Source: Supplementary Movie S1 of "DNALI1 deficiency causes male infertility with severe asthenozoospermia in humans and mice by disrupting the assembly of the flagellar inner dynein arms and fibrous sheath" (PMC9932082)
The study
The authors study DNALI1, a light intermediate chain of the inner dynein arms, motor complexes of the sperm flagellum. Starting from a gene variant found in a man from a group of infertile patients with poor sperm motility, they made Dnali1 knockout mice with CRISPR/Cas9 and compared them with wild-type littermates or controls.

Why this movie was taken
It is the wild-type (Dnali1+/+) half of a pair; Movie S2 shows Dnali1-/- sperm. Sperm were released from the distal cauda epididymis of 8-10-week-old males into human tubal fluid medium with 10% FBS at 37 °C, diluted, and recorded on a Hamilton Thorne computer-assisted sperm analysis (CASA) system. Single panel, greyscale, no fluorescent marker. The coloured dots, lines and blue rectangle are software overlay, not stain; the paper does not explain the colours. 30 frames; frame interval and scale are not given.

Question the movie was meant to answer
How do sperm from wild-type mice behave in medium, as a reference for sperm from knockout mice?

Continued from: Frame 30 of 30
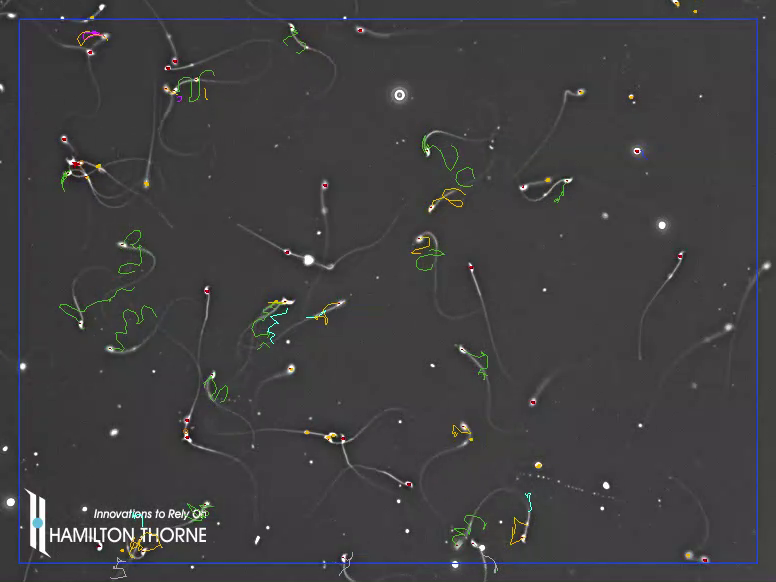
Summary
Wild-type mouse sperm swim by bending a flagellum built on a 9+2 axoneme. From other work, dyneins slide neighbouring microtubules, and activity alternating between opposing doublets produces reversing, travelling bends. No frame interval is given, so times here are frame numbers.

By frame 3, motile sperm visibly reshaped their tails and passed bends away from the head. Full reversals appeared by frame 7, and in frames 11-13 new basal curves formed while older bends persisted distally. Bends remained strong far down the tail at frame 15, suggesting active driving along its length. Beating continued to frame 30. Some reversals may include a roll of the cell about its long axis, which many free mouse sperm make in step with the beat (PMC4354980).

Progress varied. The left trio's middle sperm advanced about eight head-lengths by frame 26, in steps (clearly at frames 15-17 and 23-25) separated by pauses, then swung its head off that line by frame 30. The trio's lowest sperm and the central pair each shifted by about five head-lengths. Tethered sperm beat without escaping, and straight-tailed cells stayed still throughout.

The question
The movie answers the question partly. It clearly shows that many wild-type sperm in medium beat vigorously, with large bends that travel tailward and reverse (frames 3, 7, 13 and 17), and that this continues to the end. Some cells make net progress: comparing frames 1, 15, 23 and 30 shows it best in the left trio, the central pair and the second sperm of the upper-right group. The population is mixed, with looping, tethered and immotile cells alongside progressive ones. In the paired knockout movie, recorded the same way, the sperm in the field hold their tail shapes and positions with no visible beating, so the contrast is between bends that travel and none. One field of each cannot give a reliable motile fraction or show why the knockout cells are still. Without a stated interval or scale, absolute speed and frequency remain uncertain.

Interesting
1. The tethered clump's free tail was nearly straight at frames 7, 15 and 23 and arched between them, a beat of about eight frames. The free sperm near the top edge repeated its hook at about frames 4-5, 14 and 23, so tethering need not slow the beat much. If these 30 frames were taken at 60 per second, a setting used on a Hamilton Thorne system elsewhere (PMC8900729), both would beat at roughly 6-8 Hz, close to the 6-9 Hz reported for activated mouse sperm (PMC4354980). Bends can be followed from frame to frame, so the cycle length is fairly secure; the conversion to hertz is a guess. Calibrated, faster recording of more cells would test it.

2. The central pair stayed close and advanced together while their heads parted and rejoined and their tails changed shape separately (frames 9, 11, 21, 23 and 25). This could reflect contact along the tails or hydrodynamic coupling. Mouse sperm attached in small groups have been seen to progress more efficiently (PMC4354980), although those were joined at the head. Three-dimensional imaging, dilution and analysis of beat phase against separation could distinguish these.

3. Straight-tailed cells never beat beside vigorous neighbours, so they may be dead, damaged or not activated, rather than lacking a working axoneme. I am confident they stayed still, but not why. Viability staining, cAMP stimulation, and ATP reactivation after demembranation would separate these possibilities.

